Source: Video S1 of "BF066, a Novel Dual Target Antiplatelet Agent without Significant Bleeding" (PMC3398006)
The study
The authors test a new adenosine derivative, BF066, as an antiplatelet compound, using human platelets in vitro and a model of FeCl3 injury to mesenteric arterioles in living, anaesthetised C57BL/6 mice, with clopidogrel as the comparison drug.

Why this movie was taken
It is the untreated control for the films of drug-treated mice (the methods describe a vehicle injection for controls; the caption does not mention it). Mouse platelets were labelled with calcein (green) and injected into the tail vein; only labelled platelets are meant to be fluorescent. One mesenteric arteriole, 70–100 µm in diameter, was exposed and filmed by confocal intravital microscopy (10× objective). The paper's protocol is 1 min of filming, 1 min of topical filter paper soaked in 10% FeCl3, then a further 20 min of filming. Single panel. The printed clock runs from 22:47:51 to 23:04:09, about 16 min; a printed label gives time after injury. For the matching figure, blood flow is stated to be from right to left. Scale bar 250 µm.

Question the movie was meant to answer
What do the labelled platelets do in the arteriole before and after FeCl3 injury, when and where?

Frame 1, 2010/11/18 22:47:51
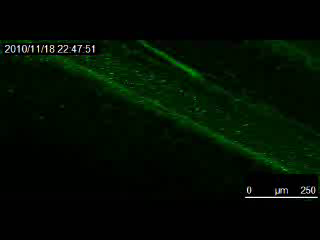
The mesenteric arteriole is in what looks like its resting state, with labelled platelets suspended in the blood and no thrombus in view. Calcein-loaded platelets appear as scattered specks and short streaks across the lumen. The streaks fit cells moving while the scanner draws each line, although one frame cannot show the direction of flow or rule out a few platelets touching the wall. Only a fraction of the circulating platelets carry dye, so the unlabelled majority and the red cells go unseen.

The platelets fill a strip roughly 85–95 µm wide, in line with the stated 70–100 µm. A smooth glowing band borders it on one side. A second band lies about 150 µm from the first, beyond a darker strip with few platelets, so it is probably the vessel's outer coat or a neighbouring structure rather than the lumen's edge. Both bands are probably autofluorescent elastin and collagen or stray dye, not a platelet coat.

In healthy arterioles, endothelial nitric oxide, prostacyclin and CD39, which degrades ADP, keep platelets quiet. FeCl3 is known to injure and strip endothelium, in part oxidatively (PMC4116643), and to give platelet- and von Willebrand factor-rich thrombi (PMC13675921); ADP, thromboxane and thrombin then recruit more platelets. No after-injury label is printed yet, so this is presumably the pre-injury minute. The experiment asks where and how fast platelets accumulate without drug treatment.

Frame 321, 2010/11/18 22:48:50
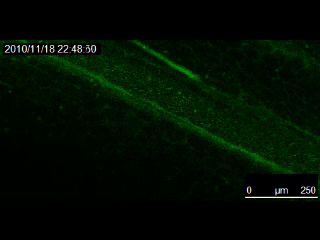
The uninjured arteriole stays quiet for this minute, and its platelets form no growing aggregate. A "baseline" label at about 22:48:20 confirms that this is the pre-injury period. Calcein-labelled platelets remain dispersed as fine specks across the lumen in a pattern that keeps changing, as expected if blood is carrying them through, though sampling is too sparse to follow single cells or read direction. The earlier streaks are now mostly dots, so I would not use their length to judge flow speed.

The bands along the vessel keep their smooth outline, which supports reading them as background tissue signal rather than accumulating platelets. At least five brighter specks within the vessel outline hold their places through the minute, moving only with the slight drift of the tissue. They could be single platelets stuck to the wall or cells in overlying tissue, but none grows. That fits an endothelium still restraining platelets, although the inhibitors themselves are not measured here.

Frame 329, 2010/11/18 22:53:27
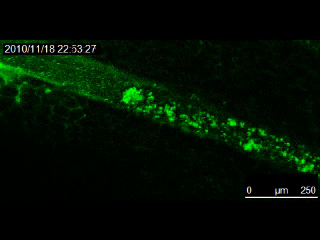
Platelets have switched from passing through to piling up, and the injured arteriole now carries many separate aggregates but no single plug. FeCl3 was presumably applied in the unsampled gap, so the onset of adhesion was missed. Calcein-labelled clumps stud a long stretch, from small clusters to one mass roughly 65 µm across. Their scatter suggests adhesion at many damaged sites, each probably growing as ADP and thromboxane recruit passing platelets; unlabelled platelets make the true thrombi larger.

The aggregates stop abruptly at the largest mass. Beyond it, downstream if flow runs as stated, the lumen holds only fine specks and short streaks, so blood is probably still moving. That edge may mark the limit of the FeCl3 contact. The wall bands are dim along the clotted stretch, perhaps from iron absorbing or quenching light, or from the shifted field and focus. That shift also probably explains the newly visible cell outlines, likely mesenteric fat, beside the vessel.

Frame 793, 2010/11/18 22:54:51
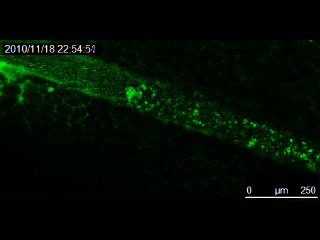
The platelet aggregates are unstable at this stage: they reshuffle and, over these 84 s, shrink overall instead of merging into a plug. A label reads 1 min after injury at 22:53:29, which puts time zero near 22:52:29. The bright aggregate area falls by about 70%, from roughly 13,000 to 4,000 µm². The largest mass loosens within about 15 s and ends smaller, but it stays at the same boundary. A neighbouring cluster on its upstream side, if flow is as stated, dwindles and is gone by 22:54:38. Clusters along one wall enlarge briefly and then thin out, while one on the opposite wall persists at reduced size. My earlier suggestion that each site was growing therefore does not hold here.

Flow is probably stripping loosely bound platelets from adherent remnants; streaks past the boundary fit continuing flow. In the core-and-shell picture from other models, the outer shell depends on weak agonists such as ADP and shrinks before it stabilises (PMC13004377). No detached embolus is caught in transit. The field drifts by some 10–15 µm, so a focus shift could account for some of the loss, though the neighbouring fat keeps its brightness and clusters disappear individually.

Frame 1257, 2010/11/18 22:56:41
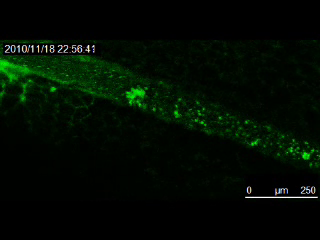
The largest thrombus rebuilds while much of the small platelet debris along the injured stretch thins, so platelets are being concentrated into fewer, larger aggregates. The mass at the boundary first loosens and dims to a thin, hooked rim around a dim centre by about 22:55:54. At 22:56:25–22:56:28 it is about twice as large, and at 22:56:41 it is a lobed clump roughly 65 µm across, about its earlier maximum. The clock skips 28 s there, from 22:55:57 to 22:56:25, so much of the regrowth went unrecorded. Upstream, if flow is as stated, the fine clusters become sparser, while one on the near wall persists and two compact ones stand out by the end.

This loss and regrowth at one site suggests that an adherent base survives and recaptures platelets, probably through ADP- and thromboxane-activated αIIbβ3 binding fibrinogen. Some recruits may be fragments shed upstream, but none can be tracked, and a small focus shift could exaggerate the thinning. Beyond the mass, platelets still appear as short streaks in an open lumen, which argues against occlusion.

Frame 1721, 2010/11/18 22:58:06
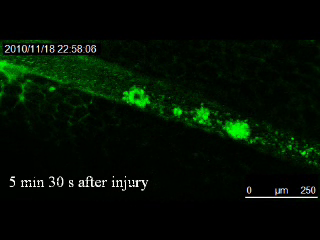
Platelet aggregation has moved into a rapid growth phase, with three new thrombi building upstream of the boundary mass, if flow is as stated. Loose calcein-labelled clusters compact at these sites, starting with the one nearest the boundary at about 22:56:50 and reaching all three by 22:57:24. The most upstream then grows fastest, reaching roughly 95 by 65 µm by 22:57:52. The smallest, nearest the boundary, shrinks again by 22:58:06 while the middle one loosens, so stability differs between sites. The 5 min 30 s label comes up at 22:58:00, putting time zero near 22:52:30, in agreement with the 1 min label.

Such acceleration probably reflects local ADP, thromboxane and thrombin activating platelets as they arrive, with αIIbβ3–fibrinogen bridges holding them. Fine clusters thin around the growing masses, but whether they join them cannot be tracked.

The boundary mass widens to a closed ring around the dim centre seen before its regrowth. Labelled platelets lay there at 22:53:27, so they may have left a gap or unlabelled cells in their place, though older platelets that lost calcein remain possible. Streaks beyond it still argue against occlusion.

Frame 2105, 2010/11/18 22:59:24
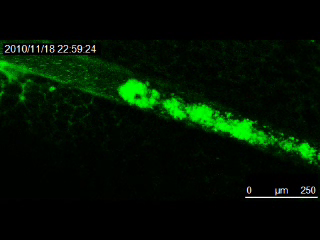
Platelet recruitment surges along the whole injured stretch, turning separate thrombi into a nearly continuous, beaded thrombus about 6 min 55 s after injury. Growth is uneven at first: from about 22:58:35–22:58:40 the boundary mass and the middle thrombus enlarge, while the others hold or loosen. The clock then jumps from 22:58:54 to 22:59:04, and across that gap every site has enlarged. All keep growing afterwards, and the bright platelet area roughly doubles between 22:58:53 and 22:59:24. By then the two upstream masses (if flow is as stated) have fused, the small cluster has regrown and almost bridges the gaps, and another aggregate forms farther upstream.

Growth within seconds at several sites suggests a shared trigger, probably rising thrombin and ADP, perhaps with slowing flow that lets these agonists build up. The missing 10 s hide which of the later sites started first, so a signal spreading from one thrombus to the next is also possible. Signal in the open lumen and in the neighbouring fat does not brighten similarly, arguing against a gain change.

The boundary mass nearly spans the visible lumen, but faint streaks beyond it suggest that some blood still passes. Its dim core shrinks but stays put, making a passing flow gap less likely than a pocket held within the aggregate.

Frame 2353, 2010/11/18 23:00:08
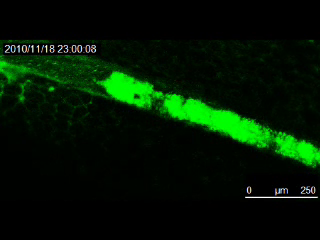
The platelets now consolidate the beaded thrombus into thick, nearly lumen-filling segments by about 7 min 40 s after injury. The small cluster widens until it abuts the fused upstream masses (if flow is as stated), and the farther-upstream aggregate thickens. Two narrow clefts still separate the segments, one beside the boundary mass crossed by only a few platelets.

The boundary mass advances about 60 µm beyond its earlier edge at a fairly steady rate of more than 1 µm per second, and ends with a pointed tip. Its dim core barely moves, which favours platelets adding to the downstream face over the whole clot sliding. Thus, even if the old edge marked the FeCl3 contact, the thrombus is no longer confined by it. Platelets probably bind the clot itself in its slower-flow lee, where ADP, thromboxane and thrombin can collect.

Unlike the earlier aggregates, these hold their gains across the interval, suggesting firmer αIIbβ3 bonds and perhaps fibrin, which is unlabelled. Specks and short streaks persist beyond the clot, so complete occlusion is not established.

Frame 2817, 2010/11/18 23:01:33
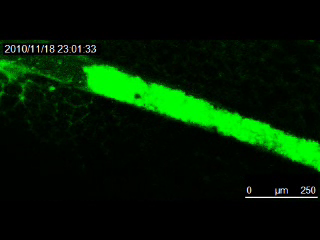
The platelets join the remaining segments into one continuous, nearly lumen-filling thrombus by about 9 min after injury. The upstream cleft (if flow is as stated) fills first, by about 23:00:50. The gap beside the boundary mass is bridged along one wall, then closes to a shallow notch. Platelets probably fill these pockets because poor washout retains ADP, thromboxane and thrombin.

The downstream face advances fairly steadily, by roughly 60 µm, and its pointed tip broadens into a blunt front almost spanning the lumen. The dim core stays put, again favouring added platelets over sliding. Continued growth there implies that platelets still arrive, either by leakage through or around the clot, perhaps outside the focal plane, or by backflow from branches.

Beyond the front, the platelets now appear mainly as sparse dots, consistent with slower flow, although dot shape alone cannot prove stasis. The thrombus signal is saturated, so further packing inside would be hidden.

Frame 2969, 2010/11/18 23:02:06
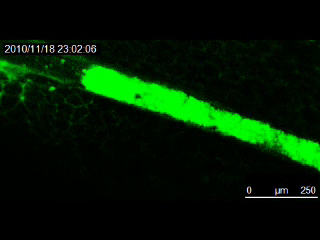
The platelets keep the long thrombus in place about 9 min 35 s after injury, but its ends are still being remodelled. The downstream face (if flow is as stated) evens out instead of advancing as a whole: the half toward the fat gains roughly 20 µm, mostly by 23:01:41, while the corner that had led recedes by a similar amount. The farthest tip does not advance, so platelet gain and loss there now roughly balance, perhaps because fewer platelets reach it. The dim core stays fixed.

At about 23:02:00, small platelet clumps lie just beyond this face. By 23:02:06 they are gone from there, and a brighter clump sits roughly 70 µm farther along the lumen. This suggests that the face sheds microaggregates and that some blood still moves, although the clumps cannot be matched one to one.

Farther upstream, platelet signal along one wall progressively thins, leaving a ragged, dimmer pocket. Residual flow is probably eroding loosely held platelets there, though a focus shift or clot contraction could contribute. The thrombus is therefore nearly lumen-filling but not uniformly stable.

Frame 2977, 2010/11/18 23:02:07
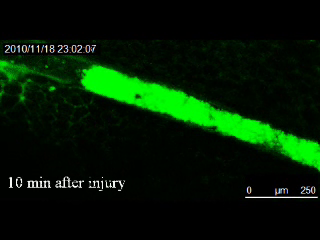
The platelet thrombus is essentially unchanged over this one second: its outline, the dim core, the marginal notches and the ragged upstream pocket (if flow is as stated) all hold. The clot is therefore stable on this timescale, but so short an interval cannot show whether growth has stopped.

Beyond the downstream face, the bright clump seen in the lumen a second ago no longer stands out, while fine platelet specks lie just off the face. This fits small aggregates being shed and carried away by residual flow, though a clump could also have left the focal plane. The brighter spot beside the vessel stays put and appears to lie outside the lumen, so it says nothing about flow.

The new label reads 10 min after injury, which puts time zero near 22:52:07, more than 20 s before the 22:52:30 given by both the 1 min and the 5 min 30 s labels; post-injury times are therefore uncertain by about half a minute.

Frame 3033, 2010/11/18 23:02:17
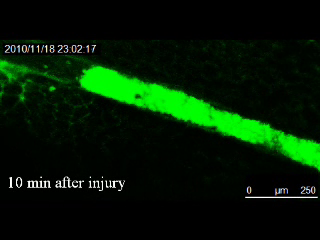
The platelet thrombus holds its shape over these 10 s, at about the labelled 10 min after injury. The dim core and the notches along its margins stay in place, so the clot is neither sliding nor visibly breaking up. The ragged upstream pocket (if flow is as stated) also persists without clear further loss, so the erosion I inferred there has at least paused. This stability probably reflects αIIbβ3–fibrinogen bonds and perhaps fibrin, which is unlabelled.

The downstream face shifts by only about 5 µm, too little to count as growth. Just beyond it, a few small platelet clumps appear at 23:02:08, and most are no longer there by 23:02:11. Other specks keep changing position in the lumen, while a small knob remains attached at the face's edge. Some fluid is therefore probably still moving, carrying shed microaggregates or platelets leaking past the clot, but the cells cannot be followed well enough to establish direction or rule out mere swirling in a stagnant pocket.

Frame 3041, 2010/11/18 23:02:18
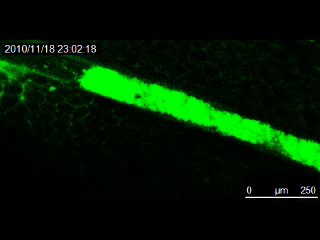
The platelet thrombus does not visibly change over this one second. Its downstream face (if flow is as stated), the fixed dim core, the marginal notches and the thin upstream pocket all stay in place, so the platelets are holding together against whatever pressure remains. One second is too short to tell a finished clot from one still growing slowly.

Just beyond the face, a few fine platelet specks occupy different positions from a second ago, while the small knob at its edge remains attached. This again fits some fluid movement past or beside the clot, but two frames cannot separate slow leakage from swirling in a stagnant pocket, or from scan noise. The neighbouring cell outlines, probably fat, look marginally crisper, which is within frame-to-frame flicker and not a tissue response. The post-injury label has gone, so the clock is now the only time reference.

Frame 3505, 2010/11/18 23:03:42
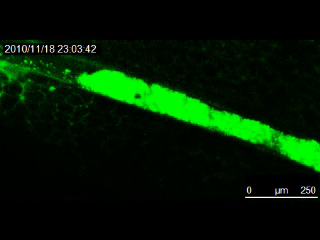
The platelet thrombus lets loose a burst of platelets from its downstream face (if flow is as stated), after which blood just beyond it almost stops moving. The face first grows a point of about 25 µm along the wall next to the fat by 23:02:46, while the opposite shoulder begins to slope back and the lumen beyond carries few labelled cells. At 23:02:52 a plume of platelets spreads from the face, and at 23:02:54 clumps are scattered through the lumen beyond. They probably broke away from the sloping shoulder or leaked past the clot in one last surge.

Clumps had kept changing position from second to second until then. From about 23:03:00 one large clump stays recognisable until 23:03:42 and drifts only some 10–15 µm back toward the clot, so flow here has nearly ceased or slightly reversed, though slow leakage remains possible. Upstream, the ragged pocket thins until about 23:02:54 and then partly refills, as expected if residual flow had been eroding it.

After the burst the tip recedes by about 15 µm and the shoulder by about 25 µm, and the notch behind the front segment deepens, while the dim core and the rest of the clot stay within about 5 µm. Platelet actomyosin pulling on αIIbβ3-bound fibrin(ogen) could shorten the front this way, but erosion could contribute. Most of the thrombus remains intact and nearly fills the lumen.

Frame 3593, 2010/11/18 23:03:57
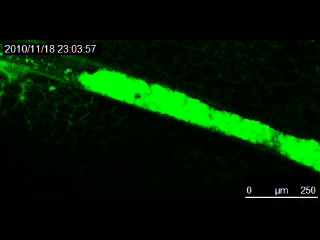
The platelet thrombus stays in place and nearly fills the lumen, with only a slight further withdrawal of its downstream tip (if flow is as stated). The tip recedes gradually by about 5 µm over these 15 s, while the dim core and the notch behind the front segment hold position. This argues against a sideways field shift or sliding of the whole clot. The change is small, but it continues the earlier trend and fits slow contraction by platelet actomyosin, or loss of a few cells from the ragged tip; no new clump is seen leaving.

The shed clump just beyond the tip creeps about 5–7 µm toward the clot, and the finer platelets farther along the lumen shift by a similar amount the same way. Several cells moving so little, and together, strengthen the case for near-stasis here and make it unlikely that the clump is simply caught on the wall. Total occlusion remains unproven, since slow leakage outside the focal plane would be missed.

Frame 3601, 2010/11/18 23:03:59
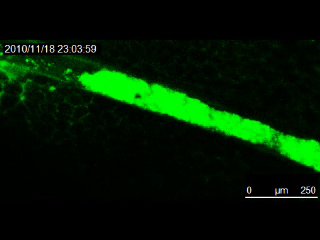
The platelet thrombus does not visibly change over these two seconds. Its downstream tip (if flow is as stated), fixed dim core, marginal notches and thinner upstream cleft all hold, so the slow withdrawal seen earlier is too small to detect on this timescale.

The free platelets tell us more. The shed clump and the separate specks farther along the lumen keep their places and spacing to within about 2 µm, whereas around 23:02:17 the specks near the face changed position within a second. Healthy arteriolar blood typically moves at millimetres per second, so these platelets are now almost stationary. This strengthens the case for near-stasis beyond the clot, probably because the aggregate blocks most or all of the through-flow. Platelets stuck to the wall would also stay put, and plasma or unlabelled cells could still leak past unseen, so complete occlusion remains likely but unproven.

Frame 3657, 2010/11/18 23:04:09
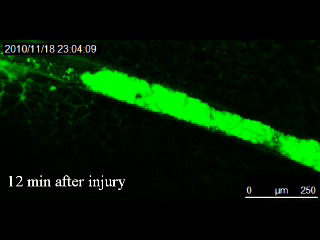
The platelet thrombus continues its slow withdrawal and still nearly fills the lumen at the labelled 12 min. Its downstream tip (if flow is as stated) recedes by roughly 10 µm over these 10 s, while the dim core stays within about 3 µm. Thin seams between the fused segments also look slightly sharper. Both fit platelet actomyosin contracting the clot, though loss of tip cells or a small focus change could contribute.

The shed clump moves about 8 µm toward the clot, and specks farther along shift a few micrometres the same way. Cells stuck to the wall should not drift together, so these are probably suspended in nearly stagnant blood that follows the retracting tip or flows back slightly. Occlusion is therefore likely, but leakage outside the focal plane remains possible.

The 12 min label comes up at about 23:04:00, placing time zero near 22:52:00. It lies closer to the 10 min label (22:52:07) than to the 1 min and 5 min 30 s labels (both about 22:52:30), and nothing in the movie shows which is right. The segments therefore joined between about 9 and 9.5 min.

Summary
Healthy arteriolar endothelium is known to keep platelets quiet, and FeCl3 removes that restraint. Before injury (22:47:51–22:48:50), calcein-labelled platelets were dispersed through the lumen without forming a growing aggregate. By 22:53:27, about 1 min after injury, platelets had clumped at many sites. Most of this early platelet area was lost by about 22:55:54, from roughly 13,000 to 3,000 µm², probably because platelet bonds were weak; the boundary mass then rebuilt by 22:56:41. From about 22:56:50, platelets built larger masses, and a surge at all sites between 22:58:54 and 22:59:24 made a beaded thrombus. Platelets joined its segments into a continuous, nearly lumen-filling clot by 23:01:33, about 9–9.5 min. ADP, thromboxane and thrombin probably drove recruitment, but none was measured. At 23:02:52–23:02:54 a burst of platelets left the downstream face (if flow is as stated); from about 23:03:00 free platelets beyond it were nearly still, and the clot's front drew back by about 30 µm, probably through contraction or loss of cells. Occlusion was therefore likely.

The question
Labelled platelets circulate singly before injury, collect at scattered sites by about 1 min after it, turn over until about 4.5 min, and then fill the injured stretch by about 9–9.5 min. They also extend the clot past its original downstream boundary. The movie answers this clearly for growth and place, but only partly for onset and occlusion. The frames at 22:47:51, 22:56:41, 23:01:33 and 23:04:09 show the sequence. FeCl3 application and first adhesion fall in an unrecorded gap (22:48:50–22:53:27), time zero is uncertain by about half a minute because the printed labels disagree, total occlusion is unproven, and filming here ends at 12 min. The companion BF066 film shows scattered small clusters but no continuous thrombus, but one vessel per treatment cannot establish a drug effect.

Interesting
1. After minutes of unstable turnover, platelets at several sites grew within seconds of each other (22:58:35–22:59:24). The boundary and middle masses led by some 15–20 s, and a 10 s jump in the clock hides the start elsewhere. Rising thrombin or slowing flow could be a shared trigger, or one thrombus could excite the next. I am confident of the surge, not its cause or order; image fibrin, a thrombin sensor and flow velocity together without gaps, with and without a thrombin inhibitor.

2. Platelets extended the clot about 190 µm beyond the boundary aggregate's 22:56:41 edge by 23:02:46, and still about 165 µm after it drew back. The thrombus surface and its sheltered lee may recruit platelets without wall damage. I am fairly sure of the extension, but the injury limit is unknown; map endothelial loss afterwards, or repeat with a precisely confined laser injury.

3. A dim core, recognisable from about 22:55:46, stayed almost fixed to 23:04:09 near the original boundary aggregate, while platelets accumulated around it. Labelled platelets lay there at 22:53:27, so they left or lost their dye. It could be a fluid pocket, unlabelled cells or older procoagulant platelets that lost calcein. I am confident it persists, not what it is; test with anti-CD41, annexin V and a plasma tracer in confocal stacks.

